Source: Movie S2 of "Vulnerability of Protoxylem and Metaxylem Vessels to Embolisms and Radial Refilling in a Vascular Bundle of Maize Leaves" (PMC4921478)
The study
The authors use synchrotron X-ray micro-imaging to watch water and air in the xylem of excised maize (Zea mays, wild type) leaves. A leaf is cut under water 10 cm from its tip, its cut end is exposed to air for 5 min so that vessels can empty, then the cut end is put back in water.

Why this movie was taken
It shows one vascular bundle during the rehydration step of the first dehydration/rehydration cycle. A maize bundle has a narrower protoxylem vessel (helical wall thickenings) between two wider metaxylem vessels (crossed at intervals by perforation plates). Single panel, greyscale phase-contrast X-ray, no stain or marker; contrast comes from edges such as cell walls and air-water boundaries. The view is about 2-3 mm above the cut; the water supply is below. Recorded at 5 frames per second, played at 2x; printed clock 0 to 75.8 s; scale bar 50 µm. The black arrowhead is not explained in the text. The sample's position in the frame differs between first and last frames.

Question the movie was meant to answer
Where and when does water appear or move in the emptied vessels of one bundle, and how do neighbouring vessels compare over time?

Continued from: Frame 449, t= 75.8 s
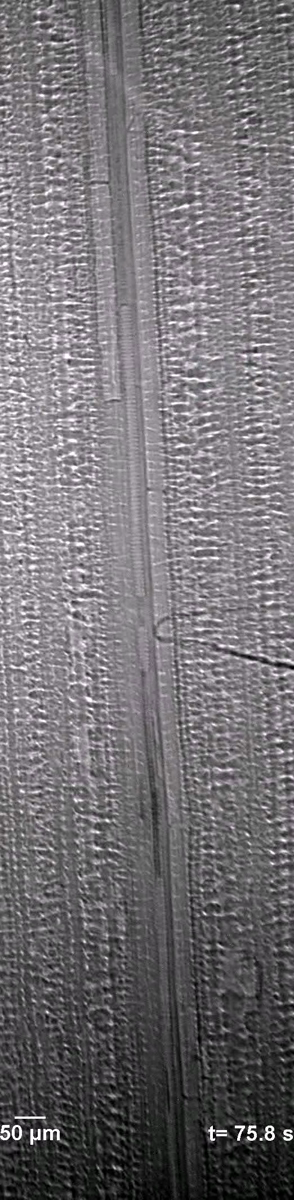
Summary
Xylem vessels are dead, wetted tubes, so without root pressure their refilling depends on water supply, capillarity and gas escape. After rehydration, one metaxylem vessel refilled from the cut end, its air-water front rising roughly 1.3 mm in steps. It held at cross-lines, probably perforation plates, at about 2.0-12.6 s, 19.8-34.6 s, 39.2-59.4 s and from 64.2-64.8 s to the end. Each of the three releases was a burst of about 0.5 to more than 1 mm/s that decayed within about a second to creep at 20-40 µm/s. Plates probably pin the meniscus until pressure below frees it.

The protoxylem filled differently. Water appeared partway along it at 20.0 s, and its lower edge descended, slowing to roughly 8 µm/s. At 43.6 s its upper edge began to advance, reaching about 110 µm farther by 57.4 s, and at the same moment a narrow conduit beside it probably lost water to gas; from 68.4 s that conduit partly refilled. Between 72.0 and 72.2 s several protoxylem stretches, one about 390 µm long, filled abruptly, leaving separate gas pockets. This suggests entry through its side. The other metaxylem vessel kept a long gas column throughout, and a second pocket, probably gas, entered it from the cut side at about 18 s. Its lower gas boundary stayed put until the view shift took it out of sight.

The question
Water was already below the front in one metaxylem vessel at the start, and it advanced upward from the cut in steps (compare 0, 23.4, 46.2, 61.2 and 75.8 s). The protoxylem began filling at 20.0 s, at separate places along its length and not from a front rising from the cut (23.4, 46.2, 75.8 s). The other metaxylem vessel did not visibly refill. Neighbouring vessels therefore refill out of step and by different routes.

The movie answers where and when clearly for the refilling metaxylem, and well for the timing of protoxylem filling, but the source of the protoxylem's water is unseen. The view shift (50.2-51.2 s) hides about a second. One bundle cannot show how typical this is.

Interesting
1. Long holds end in bursts faster than the creep. Plates may act as temporary capillary valves, with pressure or water stored below during each hold; a mesh in an artificial channel gives the same stop and acceleration (PMC6331423). I am fairly confident of pinning, less so of storage. Vary the water pressure at the cut and measure hold times while imaging plate rims in three dimensions.

2. Protoxylem filling at 20.0, 43.6 and 72.2 s began about 0.2, 4 and 8 s after metaxylem arrests, and in a companion movie (Movie S1) water also enters the protoxylem beside a stopped metaxylem front. Blocked water may leak sideways, but the variable delays, filling beside gas-filled metaxylem, and a narrow conduit emptying at 43.6 s suggest that wet walls, parenchyma or narrow conduits also contribute. My confidence in leakage is moderate at best. Test with an X-ray-dense tracer in the supply, inhibited or killed parenchyma, and many bundles scored for timing.

3. Creep repeated at about 20-40 µm/s in successive elements, far below that expected of free capillary flow. A shared limit, either water supply or gas escape, could set it. I am confident of the speed but not of the cause. Recut the leaf to change path length, or vary gas solubility, for example with carbon dioxide.

